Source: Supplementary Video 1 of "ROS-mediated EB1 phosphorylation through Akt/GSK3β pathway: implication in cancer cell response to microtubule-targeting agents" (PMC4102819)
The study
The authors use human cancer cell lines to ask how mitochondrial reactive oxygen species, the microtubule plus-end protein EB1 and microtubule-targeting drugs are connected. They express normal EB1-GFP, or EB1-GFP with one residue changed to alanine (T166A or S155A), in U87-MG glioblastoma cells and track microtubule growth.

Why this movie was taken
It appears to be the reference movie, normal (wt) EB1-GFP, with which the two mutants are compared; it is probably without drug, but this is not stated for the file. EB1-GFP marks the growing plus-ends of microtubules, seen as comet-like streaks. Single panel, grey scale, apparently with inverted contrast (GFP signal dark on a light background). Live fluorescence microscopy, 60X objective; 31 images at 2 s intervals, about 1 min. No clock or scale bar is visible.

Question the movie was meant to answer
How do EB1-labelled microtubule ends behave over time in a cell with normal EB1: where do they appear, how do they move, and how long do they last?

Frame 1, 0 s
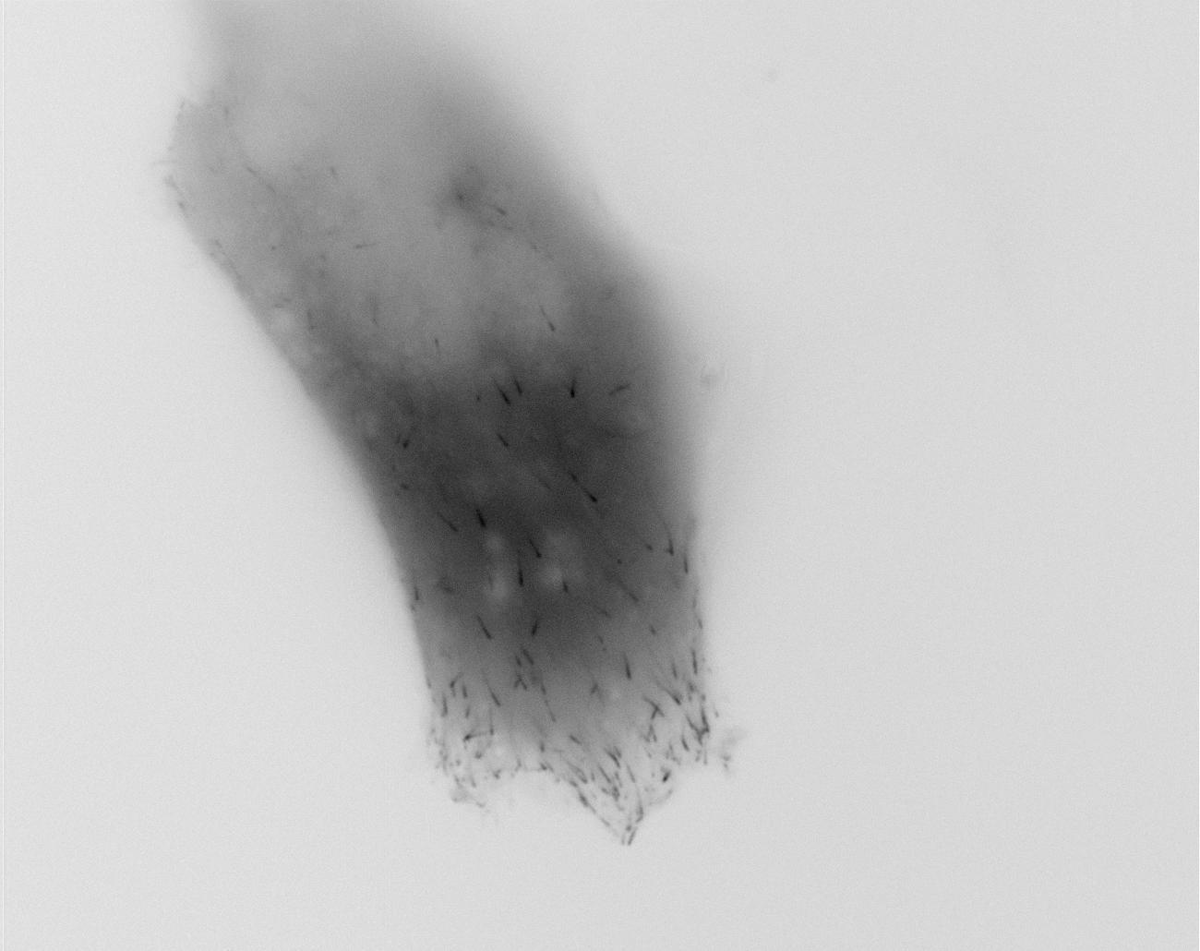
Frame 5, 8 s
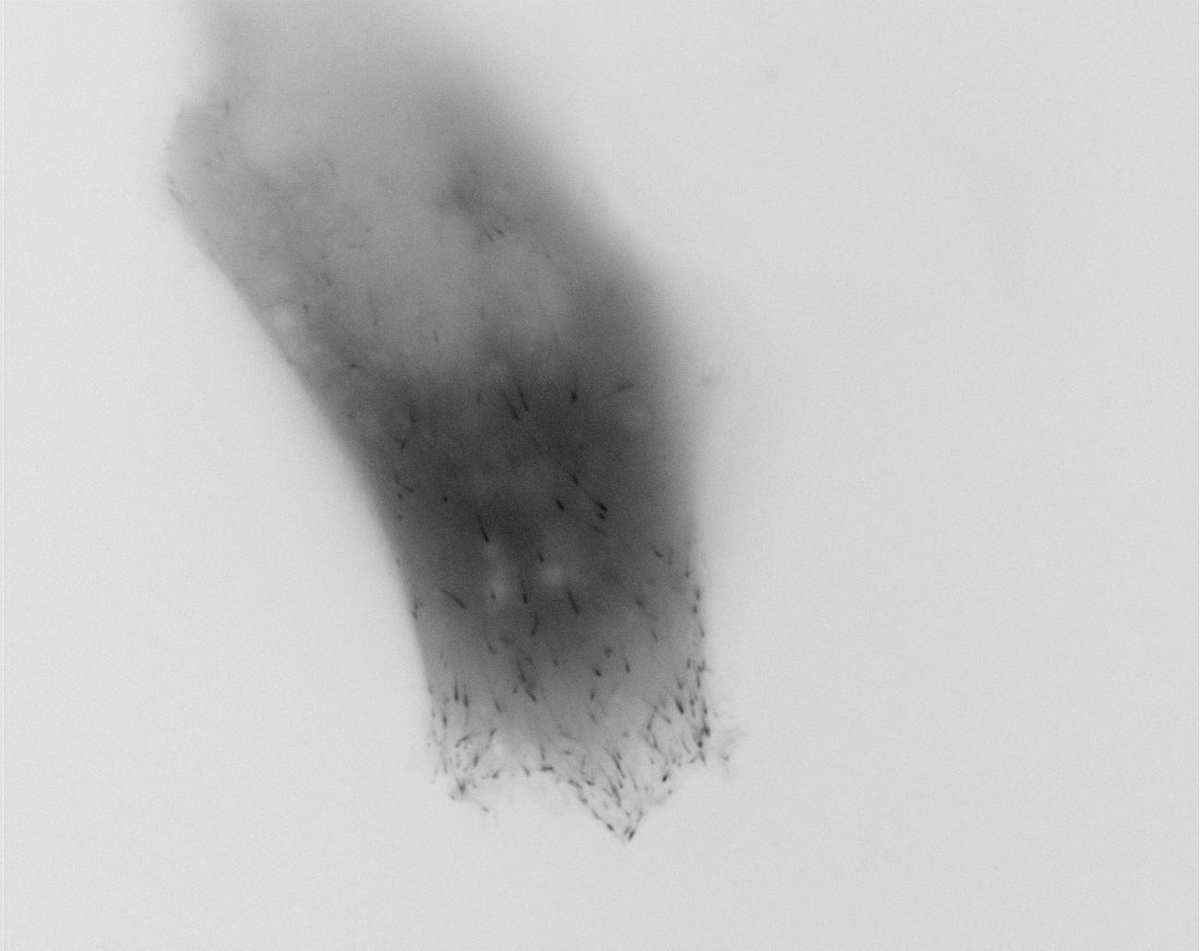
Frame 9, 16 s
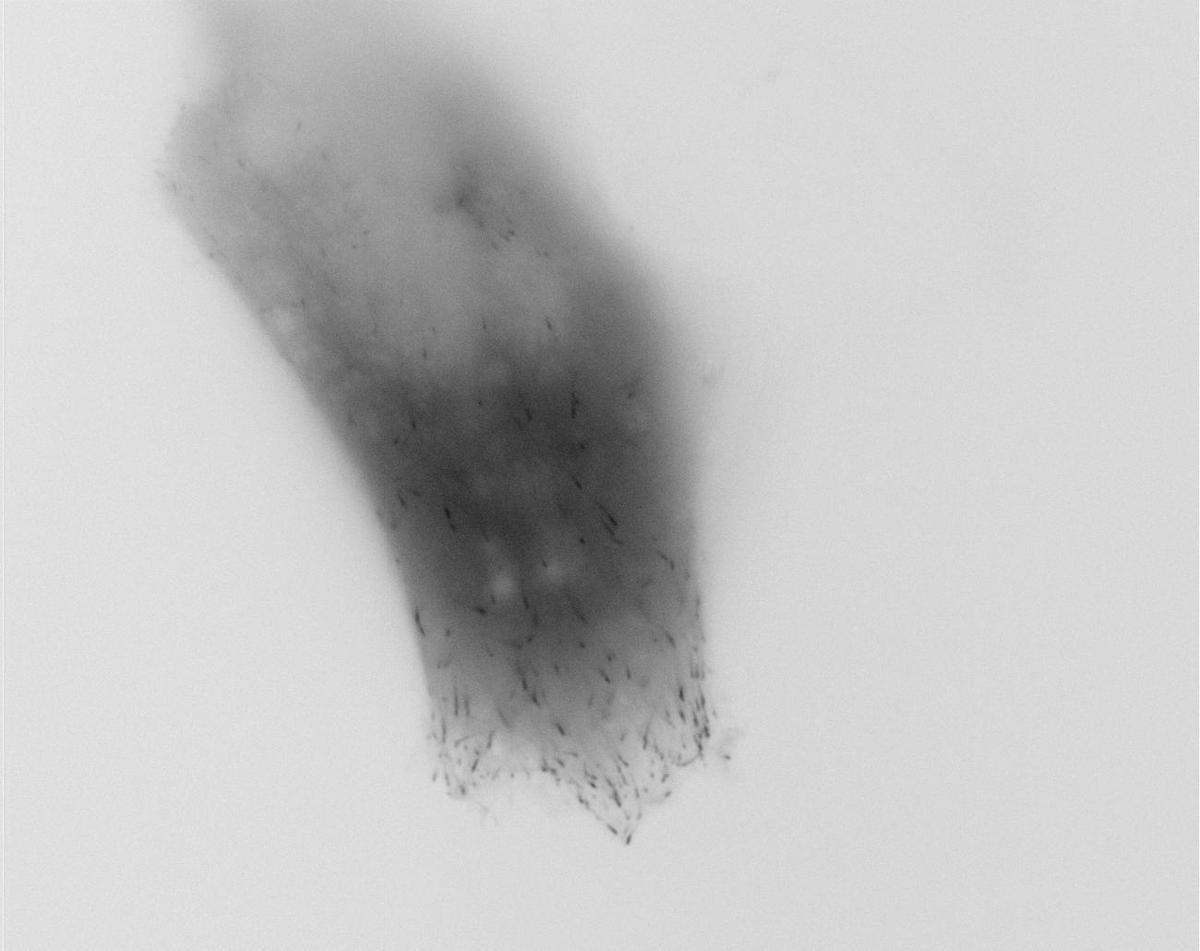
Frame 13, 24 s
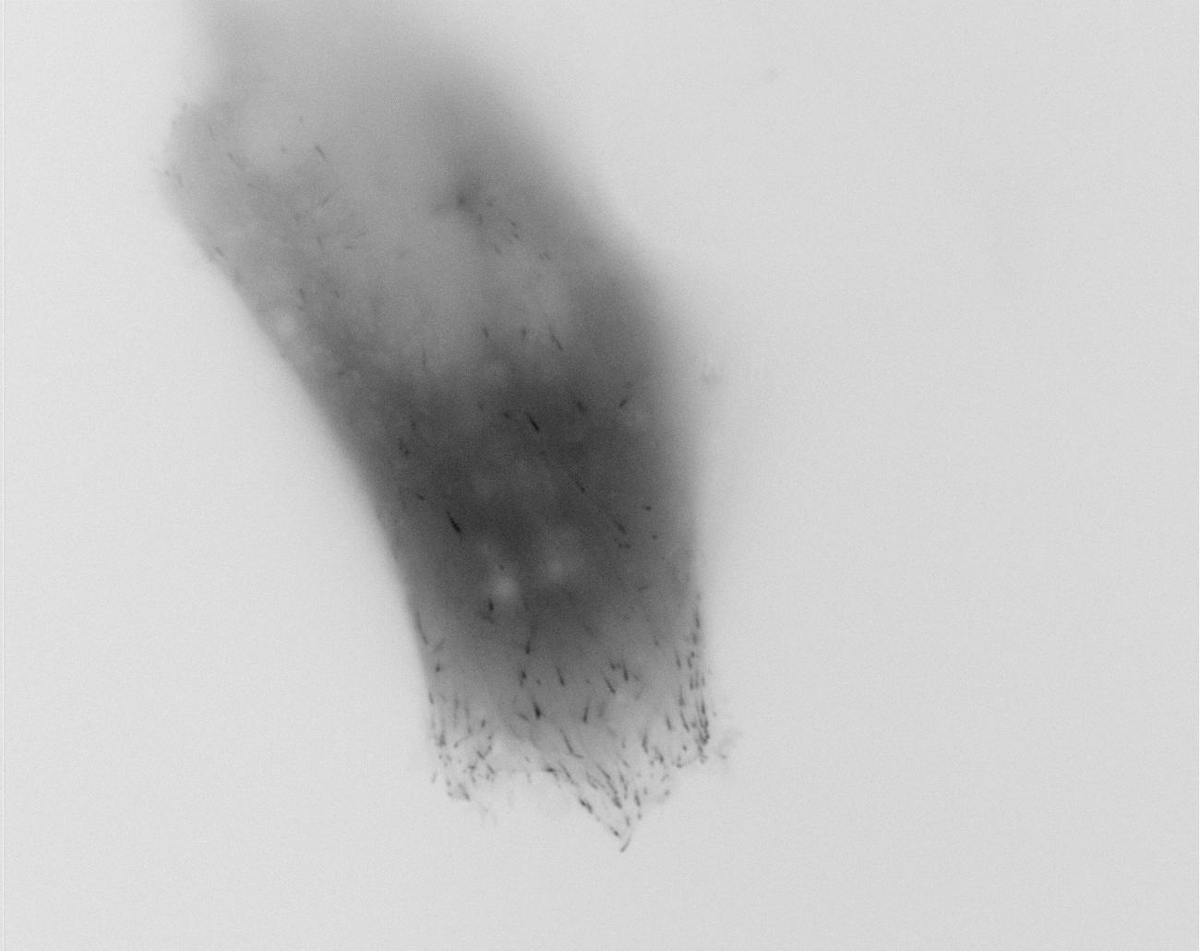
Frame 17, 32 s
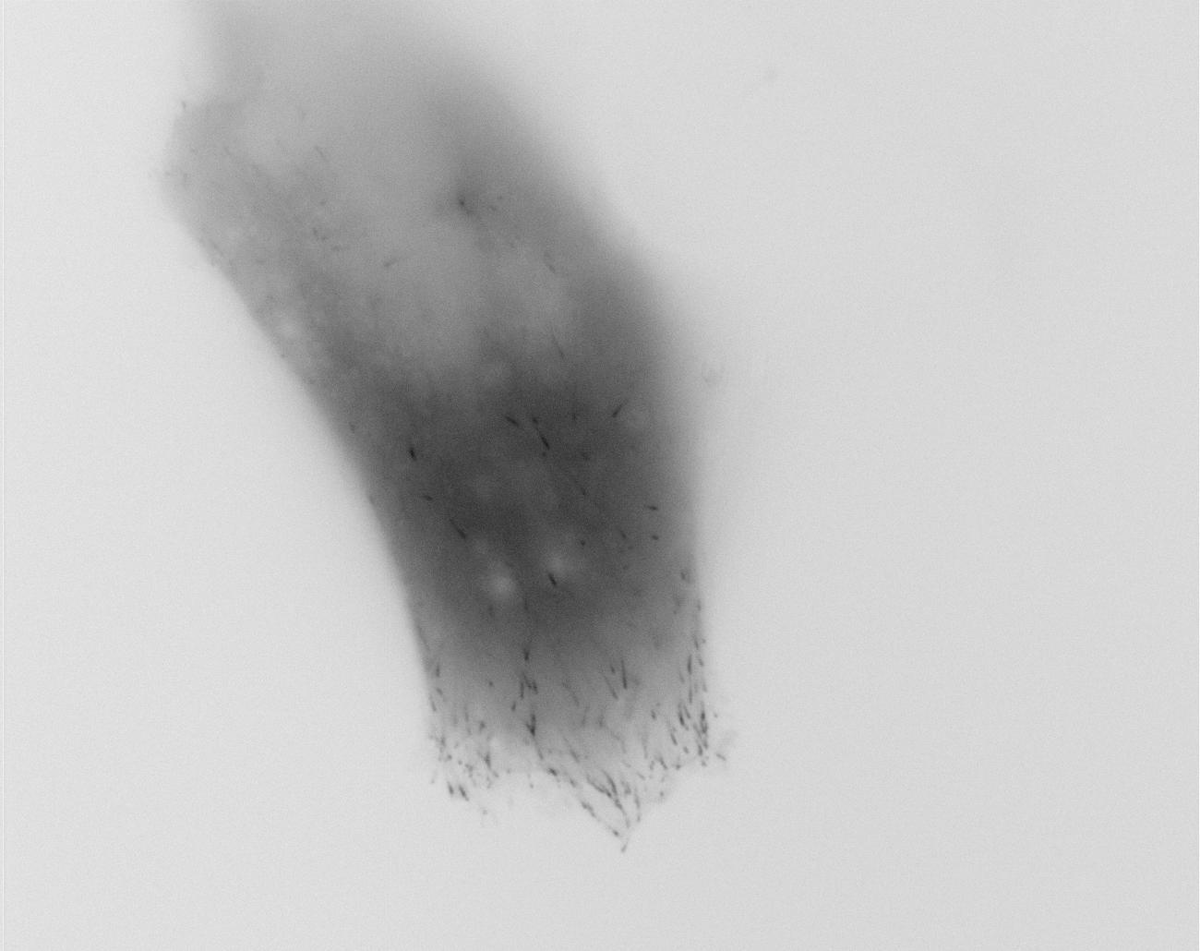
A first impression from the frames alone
Plus ends at the edge keep dense EB1 caps although they hardly advance. Seen: the edge stays packed with dense comets for the whole minute, the edge does not protrude, and its comets move about a third as fast as those in the body and thin zone (tracking in the summary). Known: a comet usually shortens and dims as growth slows, because GTP hydrolysis removes EB1 sites, so slow ends should look weak. Inference: three things could uncouple the cap from displacement. Tubulin may still be added while actin retrograde flow pushes the microtubule back or it buckles. Cortical factors may keep EB1 on slow ends. Or quick arrivals and losses at the same spots may imitate persistent ends. The earlier notes read this only as stalling. Thin cytoplasm also makes comets easier to see, which weakens the contrast argument.

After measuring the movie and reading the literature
Slow microtubule tips at cell edge keep EB1
In one glioblastoma cell, microtubule tips that nearly stop at the cell edge keep a shrunken but visible EB1 cap for tens of seconds; the cap weakens less than their speed does, but slow tips elsewhere in the same cell behave the same way.

What cannot be tested comes first: with one EB1-GFP channel, one wild-type cell and 2 s sampling, hidden growth against actin flow, buckling and cortical EB1 retention cannot be separated. What can be tested is whether slow ends at the edge are real, and how much EB1 they carry.

The slowing is real. Edge tracks move at a median 1.7 um/min (n=129) against 4.0-4.8 behind, and detections are about three times denser. Single comets can be followed for tens of seconds; 50 of 86 long edge tracks stay below 2.1 um/min, 31 of the 50 for half a minute or more. Quick arrivals do not mainly produce this: brief moving synthetic comets gave at most one such track, and ends that stop and lose EB1 within 3-6 s at most six.

The strong wording fails. Edge caps shorten from 1.34 to 0.82 um and lose about two thirds of their EB1 as ends slow. Only 4 of 31 slow edge ends have as much EB1 as a typical fast one. Yet the fall is less than proportional: 0.40 of the EB1 (95% interval 0.24-0.68) at 0.14 of the speed, with all 31 above proportionality, or 37 of 41 at a lower threshold. Selection of visible ends favours this result.

Nor is the floor special to the edge. Slow ends behind keep 0.48 (0.28-0.66), though only 8 were found (18 at the lowest threshold), and survival after slowing does not differ significantly (50/80 against 25/50, p=0.20). Edge comets have a higher peak at every speed, plausibly thin cytoplasm and focus, which is untested. Above the slowest class their total EB1 is also 1.3-1.4 times greater, which visibility may or may not explain.

The mutant movies do not settle it: edge slowing appears in one of two, and neither is a wild-type replicate.

The best account is ordinary stalling or capture of plus ends at the edge, with a general EB1 floor from fluctuating growth and slow loss of sites; the cause is inferred. Nearest in print is the weak relation of comet length to speed in living cells (PMC8606533); retained cortical ends are known from tubulin imaging, and barrier-held ends that keep growing from in vitro work. The source paper reports only cell-level means; Figs 2-4 and Supplementary Fig. 2 show nothing by position or speed. Pixel size and linearity of the 8-bit export are assumed.

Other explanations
1. Fast arrivals and losses imitate persistent ends. Test run, against: synthetic brief 4.9-7.0 um/min comets at the same density gave 0-1 slow tracks >=16 s vs 50 real; stop-and-decay arrivals at fixed sites gave 0-1 (3 s decay), 1-6 (6 s), 17 (15-30 s). The 15-30 s models themselves keep EB1 on stopped ends and still fall short. The models do not reproduce real crowding exactly. Some sites may fit, e.g. repeated bursts at (543,767). 0.06.
2. Tubulin still added while actin flow pushes the microtubule back, or it buckles. Needed test: tubulin speckles plus actin; cannot be run here. From the 0.39 ratio about 2.5 um/min of hidden growth would be needed (inference). 12% of 89 long edge tracks move inward >0.7 um/min, 42% outward; growth balanced by flow would look stationary. 0.15.
3. Cortical factors (CLASP type) hold EB1 on slow ends. Needed test: marker or depletion; cannot be run. The equal floor behind and non-significant survival difference speak against an edge-only cause. 0.14.
4. Thin cytoplasm/focus raises edge brightness. Fits the 1.3-1.4x peak at all speeds; no focus series to test it; does not explain persistence. Part of the best explanation.

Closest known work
Nearest: PMC8606533 (opened). EB3 in HT-1080 and U-118 cells: comet length follows preceding growth speed, R up to 0.47, decoration time ~2 s. Same: weak positive relation in living cells. Differs: no edge/interior comparison in the passages read; dim comets excluded.
PMC1971230 (opened): GFP-tubulin in muscle cells; most ends reaching the cortex stop and enter a 'captured' state of short growth and shrinkage. Same: long dwell of slow ends. Differs: tubulin marker; no EB signal against speed in the passages read.
PMC6035287 (opened): in vitro barriers; ends stall, slide or buckle; buckling ends grow while staying in place; CLASP2 suppresses catastrophes. Differs: purified system. Its cited Mimori-Kiyosue 2005 I could not open.
PMC7018511 (opened): lifetime = comet length / speed; hydrolysis ~0.2/s, faster loss than here.
PMC5383399 (opened): KIF21B pauses or very slow growth show loss of EB3; contrast to retained EB1 here.
PMC4245908 (opened): EB1 puncta in actin cortex of fixed neurons; no speed.
Left as new: only a measured slow-end EB1 floor in one U87 cell, at the edge and behind it.

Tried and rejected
Rejected as causes: drift, repeated frames, bleaching; brief arrivals as main source of slow tracks (synthetic movies); detection threshold alone (5, 4, 3 give 0.40, 0.41, 0.32); optical width alone (slow-end FWHM 0.70-0.73 um vs transverse 0.47 um).
Dropped claims: longer survival of slow edge ends (0.76 vs 0.66 per overlapping window, a check, is not significant with one window per track); slower EB1 loss at the edge (threshold-dependent).
First mask for other2 was too loose, redone. Not possible: lattice flow, buckling, focus, CLASP.

